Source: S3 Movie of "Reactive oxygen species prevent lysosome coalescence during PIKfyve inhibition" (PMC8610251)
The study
The authors expose cultured cells to agents that raise reactive oxygen species (ROS) by different routes, and test how this affects lysosome size, number and dynamics, with or without inhibition of the lipid kinase PIKfyve.

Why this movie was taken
It is one of a set of live recordings of lysosome motility in RAW 264.7 mouse macrophages given vehicle, a ROS agent or a microtubule drug. These cells received 1 μM rotenone, a mitochondrial respiratory chain inhibitor, for 60 min; the caption lists no PIKfyve inhibitor. Lysosomes (here including late endosomes and endolysosomes) were pre-loaded with Lucifer yellow, a fluid-phase dye, shown in grey/white. Single panel; one mid-cell spinning disc confocal plane, every 4 s for about 3 min (46 frames; printed clock 0:00:00 to 0:03:01.876). Scale bar 7 µm. Thin lines over the image are probably lysosome tracks from the Imaris tracking software; the caption does not explain them.

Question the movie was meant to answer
How do lysosomes move in macrophages treated with rotenone, in terms of speed, track length and displacement?

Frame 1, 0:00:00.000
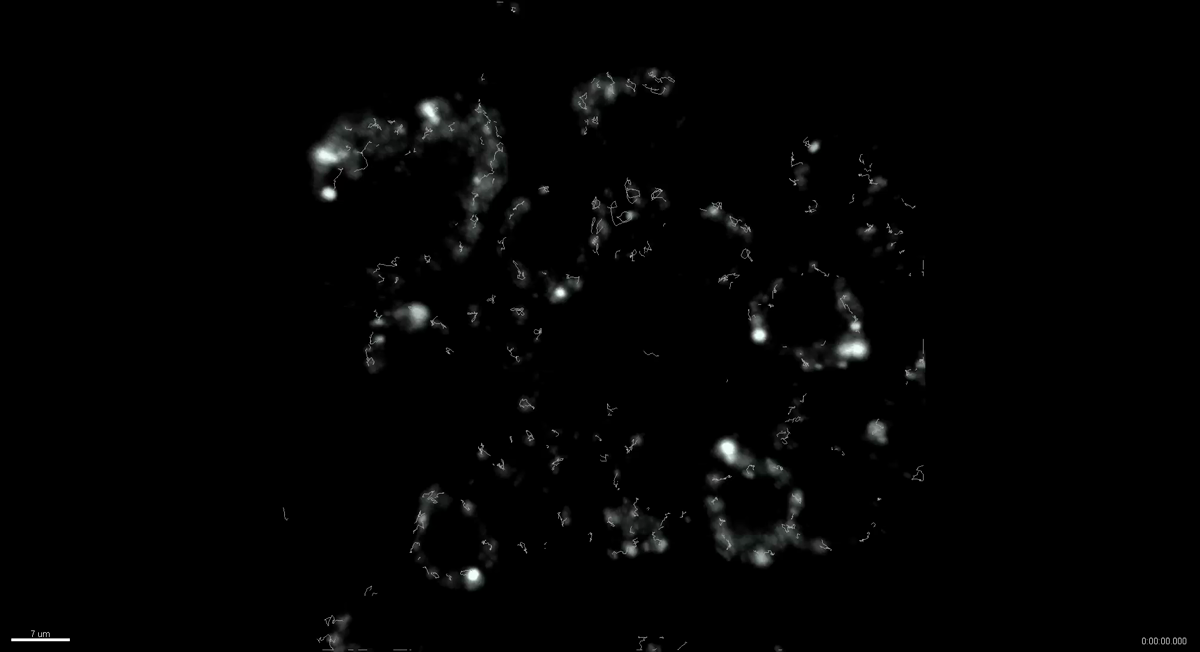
These RAW macrophages have stored Lucifer yellow, taken up by fluid-phase endocytosis, in their late endosomes, endolysosomes and lysosomes, so the dye marks the organelles' lumen while the rest of each cell stays dark. Lysosomes normally alternate between jiggling in place and directed runs along microtubules, with dynein pulling them toward the cell centre and kinesins carrying them outward. This traffic brings them into contact for fusion and exchange, balanced by fission.

Rotenone has blocked complex I for an hour, which is expected to raise mitochondrial ROS. The recording tests whether lysosomes still travel normally. Slower motion could reflect oxidative damage to motors or tracks, but also reduced ATP or, as known from other work, rotenone's own microtubule-destabilising activity (PMC5539279).

At the start, lysosomes curve around dark, roughly 7–9 µm interiors that are probably nuclei, and scattered puncta lie elsewhere. A few much brighter bodies could be enlarged lysosomes or tight clusters that this plane cannot separate. The overlaid paths, if they are whole-movie tracks, preview the motion: most are tangled and span about 0.5–2 µm, while a few loop or extend to nearly 3 µm. That suggests mostly confined movement with some excursions. The paths drawn over vehicle-treated cells in the companion movies are similarly short, so this confinement cannot by itself be called impaired.

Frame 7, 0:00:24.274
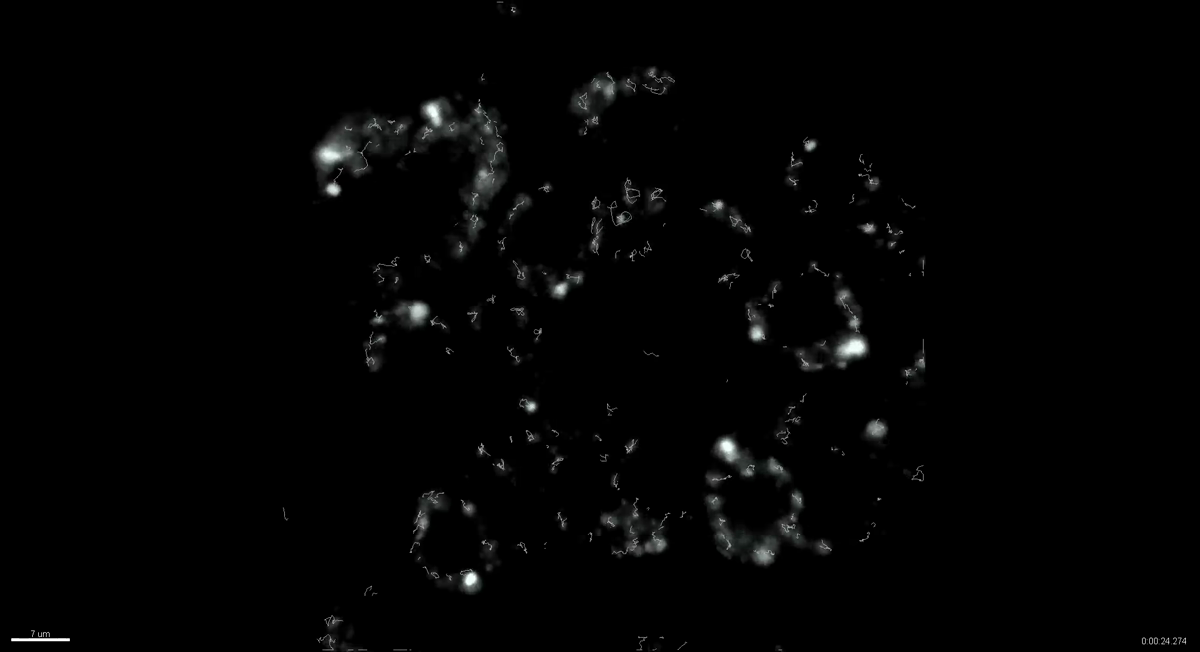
Over these 24 s, most lysosomes jostle close to where they started, and the perinuclear arcs and rings keep their layout. The cells themselves are therefore nearly still, so the small shifts mostly belong to the organelles. The clearest traveller is a lysosome in the upper central cell, which moves about 1.6 µm along a curve and ends about 1.1 µm from its start, tracing the loop drawn around it. The bright lysosome at the free end of the large arc creeps about 0.7 µm, and the one at the lower edge of a perinuclear ring moves about as far. These net drifts are near 0.03–0.045 µm/s, whereas sustained motor-driven runs in other cells reach roughly 0.5–1 µm/s. Tethering, crowding or opposing motors could hold them, and quick back-and-forth steps could be missed at 4 s sampling.

A faint lysosome between the central cells brightens with little sideways travel, while a bright one on another ring dims. Movement into and out of this thin optical plane probably explains both; no fusion or fission is resolved.

The overlaid paths have not grown, and the looping lysosome runs along its own, supporting their reading as whole-movie tracks.

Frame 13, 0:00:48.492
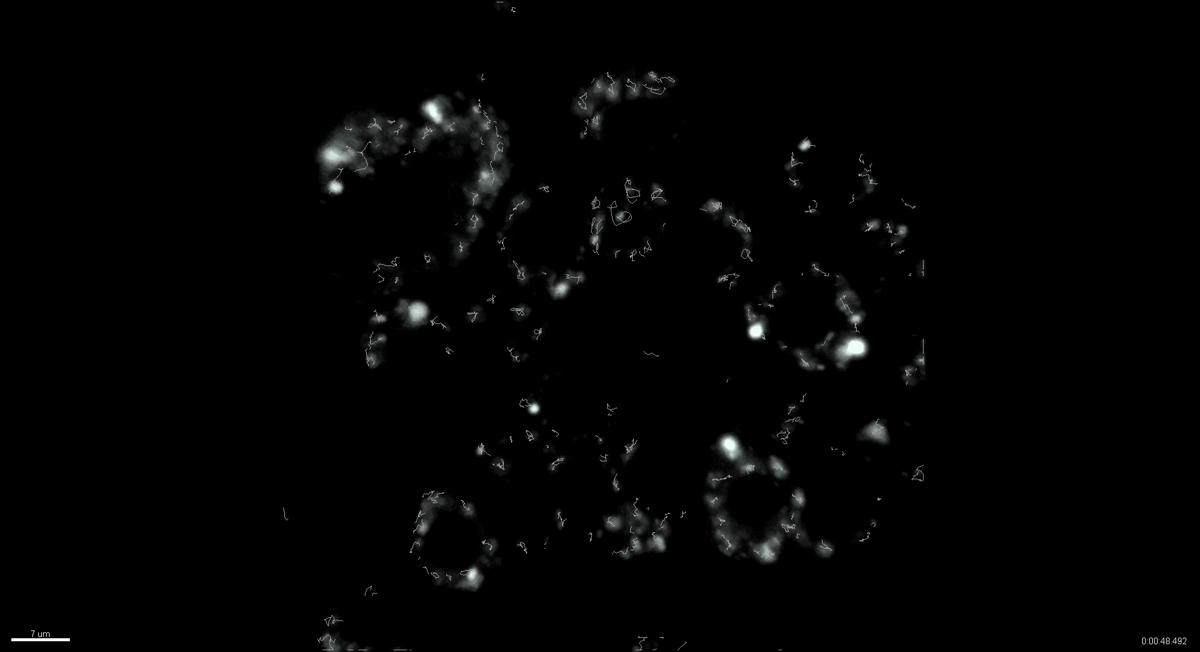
The lysosomes are still mostly confined, with small local rearrangements instead of long trips. The isolated lysosome between the central cells, now bright, creeps about 0.5 µm in 24 s, and one near the edge of the upper-right cell moves about as far. The looping lysosome in the upper central cell turns back, covering about 1 µm of path but ending within 0.4 µm of where it began the interval. The large bright bodies in the perinuclear arc and beside the rings hardly change place. Motors pulling in opposite directions, tethering to other organelles or crowding could each produce this, and rotenone's contribution cannot be separated without the vehicle cells.

A lysosome on one side of the right-hand ring brightens, while the brightest one on the lower-left ring dims and spreads late in the interval. Both stay nearly in place, so vertical movement or reshaping through the thin plane is likelier than fusion or fission. Oxidative membrane damage could in principle let dye leak. The Lucifer yellow stays in discrete organelles, which argues against widespread rupture, but dilute cytosolic dye would fall below the black level of this display, so a haze could not be seen.

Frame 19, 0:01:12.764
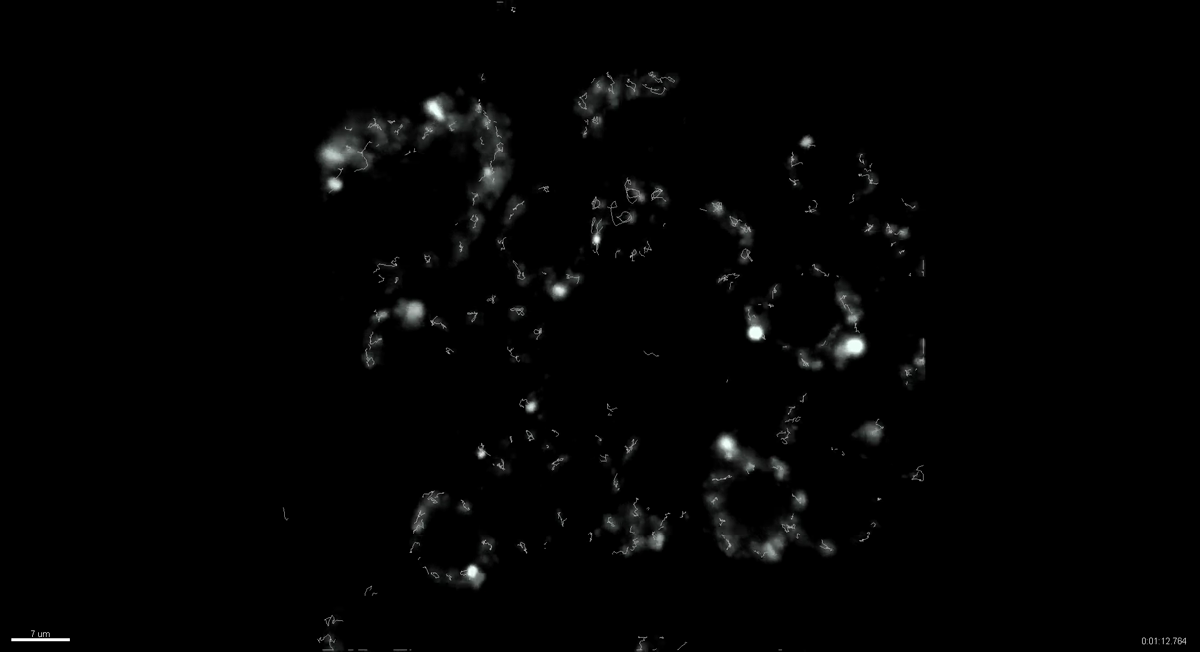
The lysosomes remain mostly confined, and the clearest changes are in how much dye sits in the focal plane rather than in travel. Along the side of the upper central cell's ring, a faint lysosome brightens into a compact point within about 8–12 s and then holds its place. Vertical movement into the plane is the simplest cause. Fusion with a neighbour could also concentrate dye, but no pair is seen merging.

The lysosome on the lower-left ring that had dimmed and spread is compact and bright again, while the isolated one between the central cells dims slightly. The reversal weakens dye leakage or fission as explanations and favours repeated small movements through the plane.

The lysosome inside one of the widest looping paths now completes its circuit. It covers about 2 µm of path in 24 s and ends about 1.2 µm from where the interval began, but only about 0.4 µm from where it stood at the start of the movie. Its loop is therefore real movement of one organelle, and path length and net displacement must be judged separately. Some motility persists, though this cannot tell motor steps along curved or crossing tracks from passive carriage by the cytoplasm.

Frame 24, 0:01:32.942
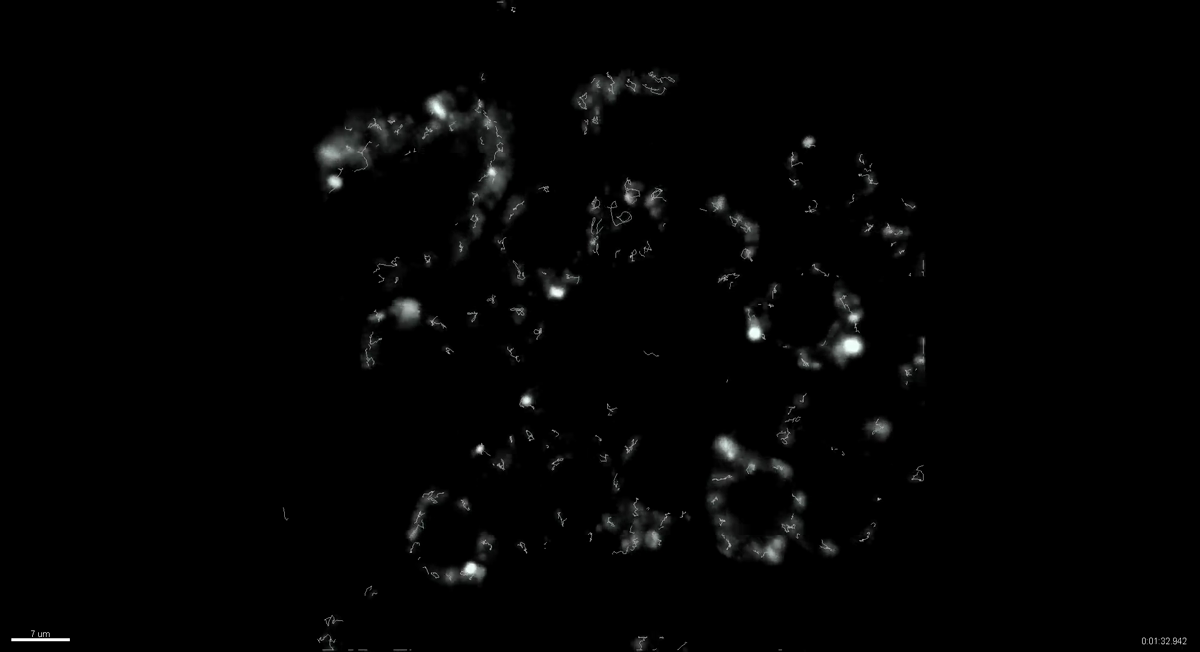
Most lysosomes stay confined, but the plane keeps sampling different ones. The compact lysosome that had appeared on the upper central cell's ring fades within about 4–8 s, and no bright neighbour appears beside it to suggest a run along the ring. Its rise and loss within well under a minute fit a brief passage through the plane, which weakens fusion as an explanation for its earlier brightening. Dye release from a single organelle cannot be excluded, because diluted dye would not show on this display.

In the same cell another lysosome brightens and moves about 1.4 µm along a curve in 20 s, about 0.07 µm/s. The isolated lysosome between the central cells creeps roughly 0.9 µm, about 0.045 µm/s. Both are far below a sustained motor-driven run. The punctum near the isolated one and the bright lysosome on the lower-left ring shift about 0.5 µm in a similar direction. Part of this may therefore be shared cell or cytoplasmic drift, which would inflate track displacement without any motor stepping. The large bodies on the right-hand ring barely move, so drift is not uniform across the field.

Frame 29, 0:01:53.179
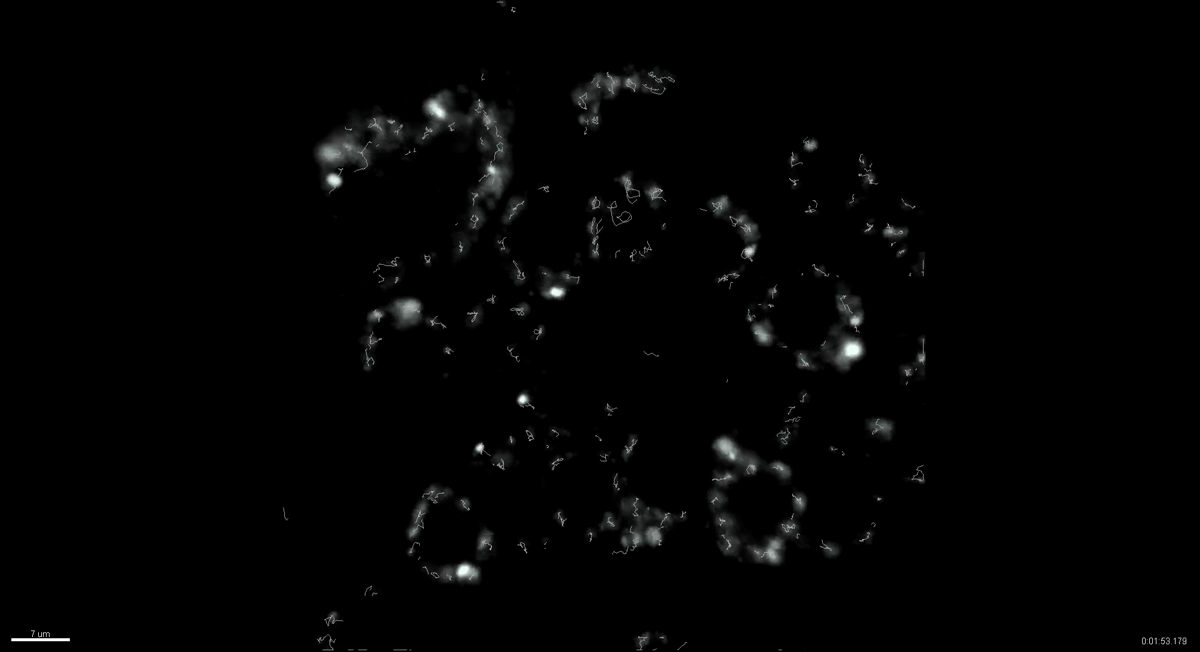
Most lysosomes keep the confined pattern, but one in the upper central cell makes a faster excursion. It travels about 1.9 µm in 20 s, away from the cell's dark interior, at roughly 0.1 µm/s and up to about 0.5 µm between frames. A short motor-driven step is possible, though the movement ends there and stays well below a sustained run.

The other clear event is the loss of one bright Lucifer yellow spot on the side of the right-hand ring nearer the central cells. That compact lysosome dims over about 8 s, leaving a broader, dimmer body whose centre lies about 1 µm toward the ring's interior. The large bright body on the opposite side of the same ring keeps its signal, so bleaching or cell-wide dye loss is unlikely. Probably the lysosome drifted sideways while leaving the thin plane, or left a dimmer neighbour in view. Fusion with that neighbour, diluting the dye, would look similar and cannot be excluded, nor can release of dye too dilute to display.

In the neighbouring arc above, one lysosome brightens gradually without travelling. The lysosome on the lower-left ring creeps about 0.8 µm in 20 s, roughly 0.04 µm/s, and the isolated one about 0.4 µm.

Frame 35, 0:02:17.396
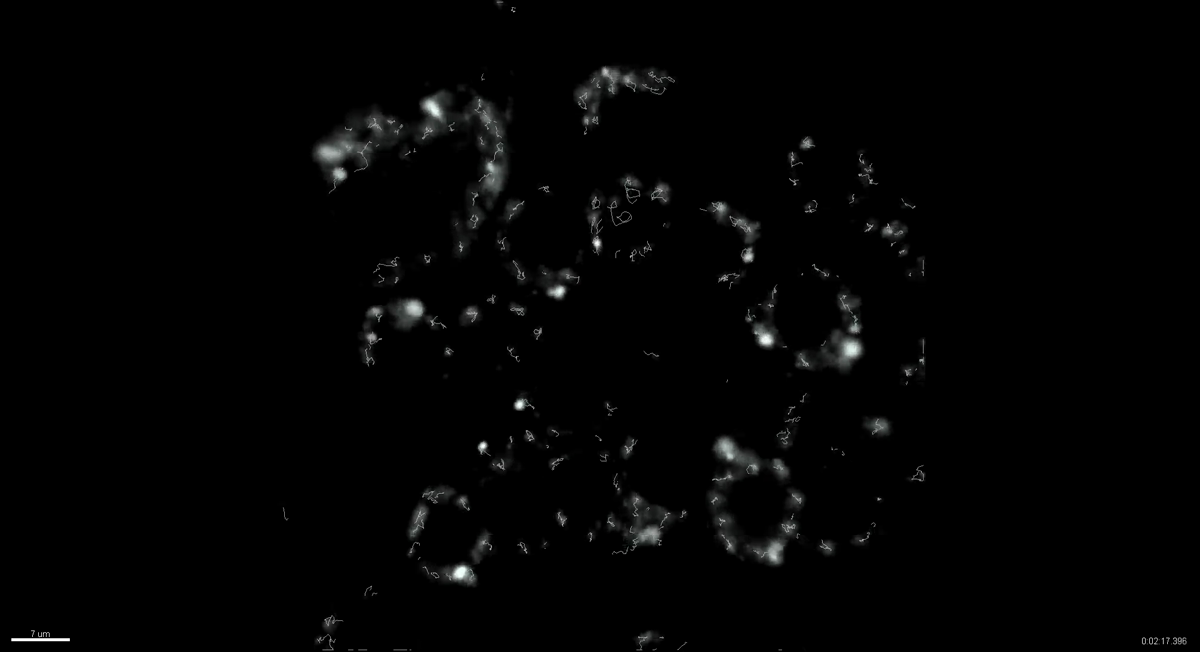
The lysosomes remain confined, but two recoveries of Lucifer yellow signal clarify the earlier losses. On the right-hand ring, the dim body left behind when the bright spot vanished fades further, then is joined or replaced over the last 8–12 s by a compact bright lysosome. This lies about 0.5–0.7 µm farther from the lost spot, some 1.5–1.7 µm from where it was last compact. One lysosome that sank or rose out of the plane while creeping sideways, then came back, would explain this; it weakens dilution by fusion or dye loss, although a different lysosome could have arrived. On the upper central cell's ring, a lysosome brightens within about 8–12 s and creeps about 0.7 µm along the ring, again without an approaching neighbour.

The isolated lysosome creeps about 0.7 µm in 24 s (0.03 µm/s), while the nearby punctum moves about 0.4 µm roughly the opposite way. Shared drift alone therefore cannot explain both. Local forces, from motors or cytoplasmic jostling, must contribute.

The lysosome at the large arc's free end dims as it shifts nearly 1 µm toward the arc, probably sinking or rising out of focus. No sustained long-range run appears, and rotenone's share in this confinement still needs the vehicle comparison.

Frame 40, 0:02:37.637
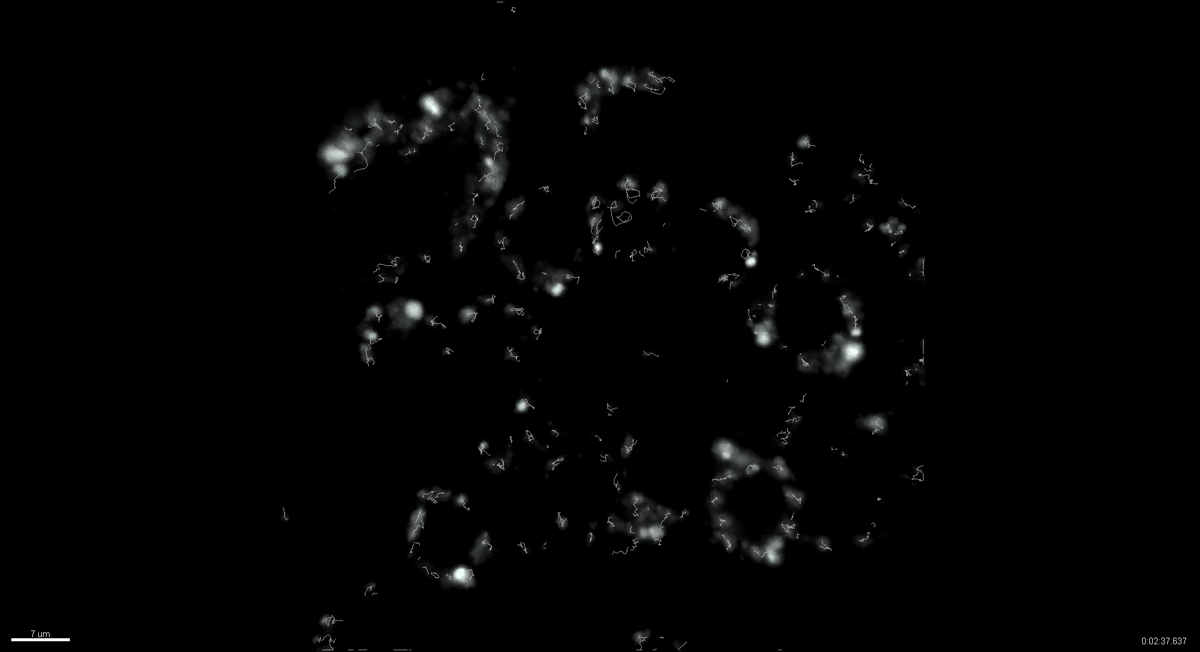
Most lysosomes are still confined, and Lucifer yellow intensity again changes more than position. On the right-hand ring, the compact lysosome that had just recovered dims and broadens modestly over the last 8–12 s, shifting only about 0.4 µm. This second weakening within about 1.5 µm of the first loss fits repeated movement through the focal plane, although reshaping or an overlapping neighbour is possible. The isolated lysosome and its nearby punctum both dim with little travel, while the lysosome at the tip of the upper-right arc brightens as it creeps about 0.6 µm (0.03 µm/s). Opposite changes in different cells argue against bleaching or general dye release as the main cause.

At the large arc's free end, the large body brightens again and its brightest part moves roughly 0.7–1 µm along the arc, while its smaller neighbour keeps fading beside it. A change in which part of a cluster lies in the plane could look like this without the body itself travelling. Their signals overlap more, but no merger is resolved, so they could be touching or simply stacked in depth. Some active transport may persist in short, opposed steps, but none becomes a sustained run.

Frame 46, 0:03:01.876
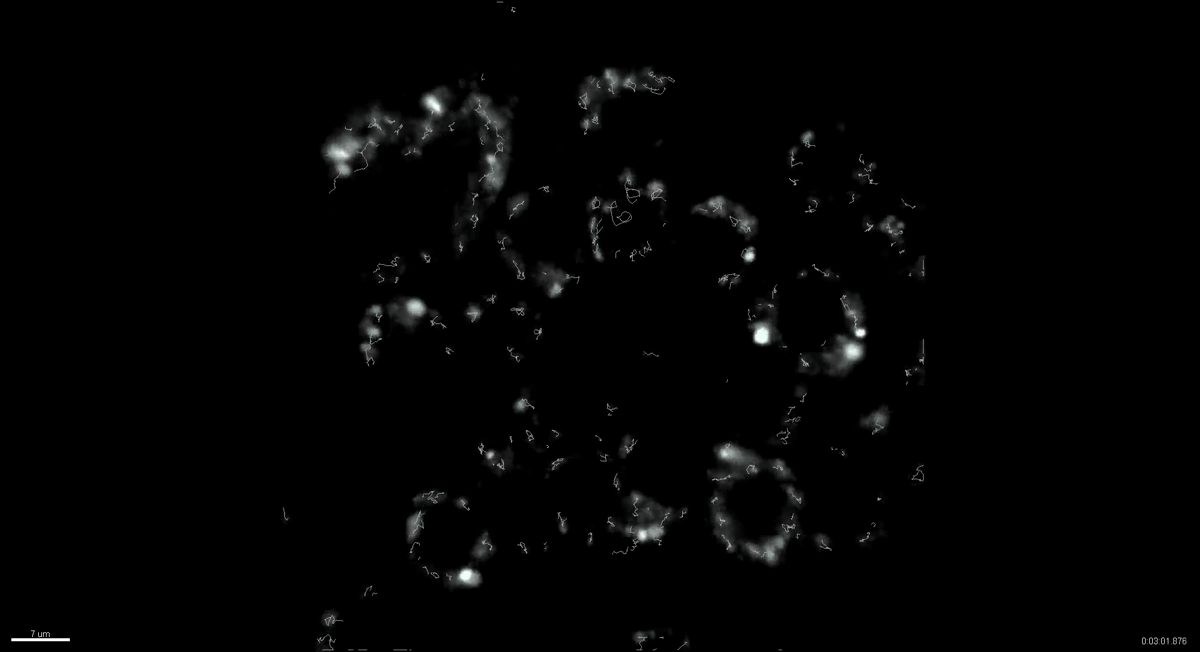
The lysosomes end the recording mostly as confined as they began, still gaining and losing Lucifer yellow signal nearly in place. On the right-hand ring, the lysosome that had dimmed twice becomes compact and very bright within about 8 s, moving less than 1 µm. This further recovery near the same site strengthens repeated passage through the focal plane over dye leakage, although a neighbour could have taken its place. A small lysosome across that ring also brightens, while those on the upper central cell's ring and between the central cells fade, so bleaching alone cannot explain the changes.

The punctum near the isolated lysosome fades, then one reappears about 1–1.4 µm away; identity across the gap is uncertain. The lower-left ring's lysosome creeps about 0.6 µm (0.03 µm/s).

Over three minutes, rotenone-treated macrophages retain local lysosome motion without an evident sustained run. Vehicle-treated cells in the companion movies show lysosomes moving just as locally and at similar frame-to-frame speeds, so this confinement need not be an effect of rotenone, and no loss of motion to ROS, low ATP or microtubule damage is evident here.

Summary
Lysosomes normally combine jiggling in place with dynein- and kinesin-driven runs on microtubules, which bring them together for fusion and exchange. In these macrophages, after an hour of rotenone, Lucifer yellow-filled lysosomes kept moving but stayed mostly local. The arcs and rings around probable nuclei held their layout from 0:00 to 3:02. Most followed lysosomes crept about 0.4–1 µm per 20–24 s (roughly 0.02–0.045 µm/s), sometimes reversing. In the upper central cell one circled a loop between 0:00 and about 1:17, and another travelled about 1.9 µm between 1:33 and 1:53 (roughly 0.1 µm/s).

The commonest changes were in dye signal. An isolated lysosome between the central cells brightened by about 0:28 and had faded by 3:02. One on the right-hand ring dimmed around 1:41–1:53, recovered by 2:17 about 1.5 µm away, weakened by 2:38 and was bright at 3:02. Passage through the thin focal plane explains these best, although neighbours may substitute for one another. No fusion or fission was resolved; leaked, diluted dye would not be visible because the display clips dim signal to black.

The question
Answered for this one recording: lysosomes move slowly and locally, much as without rotenone. Tracked the same way, bright lysosomes have a median frame-to-frame speed of about 0.021 µm/s here, 0.022–0.025 µm/s in two vehicle movies and 0.014 µm/s in the hydrogen peroxide movie. Displacement over 24 s is typically about 0.25 µm here and 0.26–0.28 µm in vehicle. So rotenone causes at most a small slowing, while peroxide clearly slows them. In COS-7 cells, low rotenone doses left microtubules looking intact and 10 µM depolymerised most of them (PMC5539279), so little loss of transport at 1 µM is plausible.

Path length and displacement differ: the looping lysosome covered about 5 µm in 77 s but ended within 0.5 µm of its start, and the lower-left ring's lysosome wandered about 1.5 µm but ended about 1 µm from its start. The overlaid paths mostly span 0.5–2 µm.

True speed is uncertain: 4 s sampling misses brief steps, one plane misses vertical motion, and drift, localisation error and focus gaps distort tracks. One movie per condition cannot replace the study's pooled statistics.

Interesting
1. At the large arc's free end, a small lysosome creeps about 3.3 µm toward a larger body over three minutes, along its drawn path, and comes to rest beside it by 2:38–3:02. Slow transport or a membrane tether could be bringing them together for fusion. The approach is clear; contact is unproven. Test with fast volumetric imaging and two-dye content mixing.

2. Bright signal repeatedly returns within about 1.5 µm of one site on the right-hand ring. A lysosome may be held there while moving vertically, perhaps at a contact with another organelle. Recurrence is clear, but identity and anchoring are uncertain. Test with z-stacks and ER or microtubule labels.

3. A lysosome in the upper central cell really does follow a loop nearly 2 µm across, so at least this path is not tracking error. It could be moving around an unlabelled organelle or along crossing microtubules, or be carried by the cytoplasm. The movement is clear, the cause is a guess. Test with labelled microtubules and mitochondria, faster imaging, and simulated random tracks, in vehicle cells too.

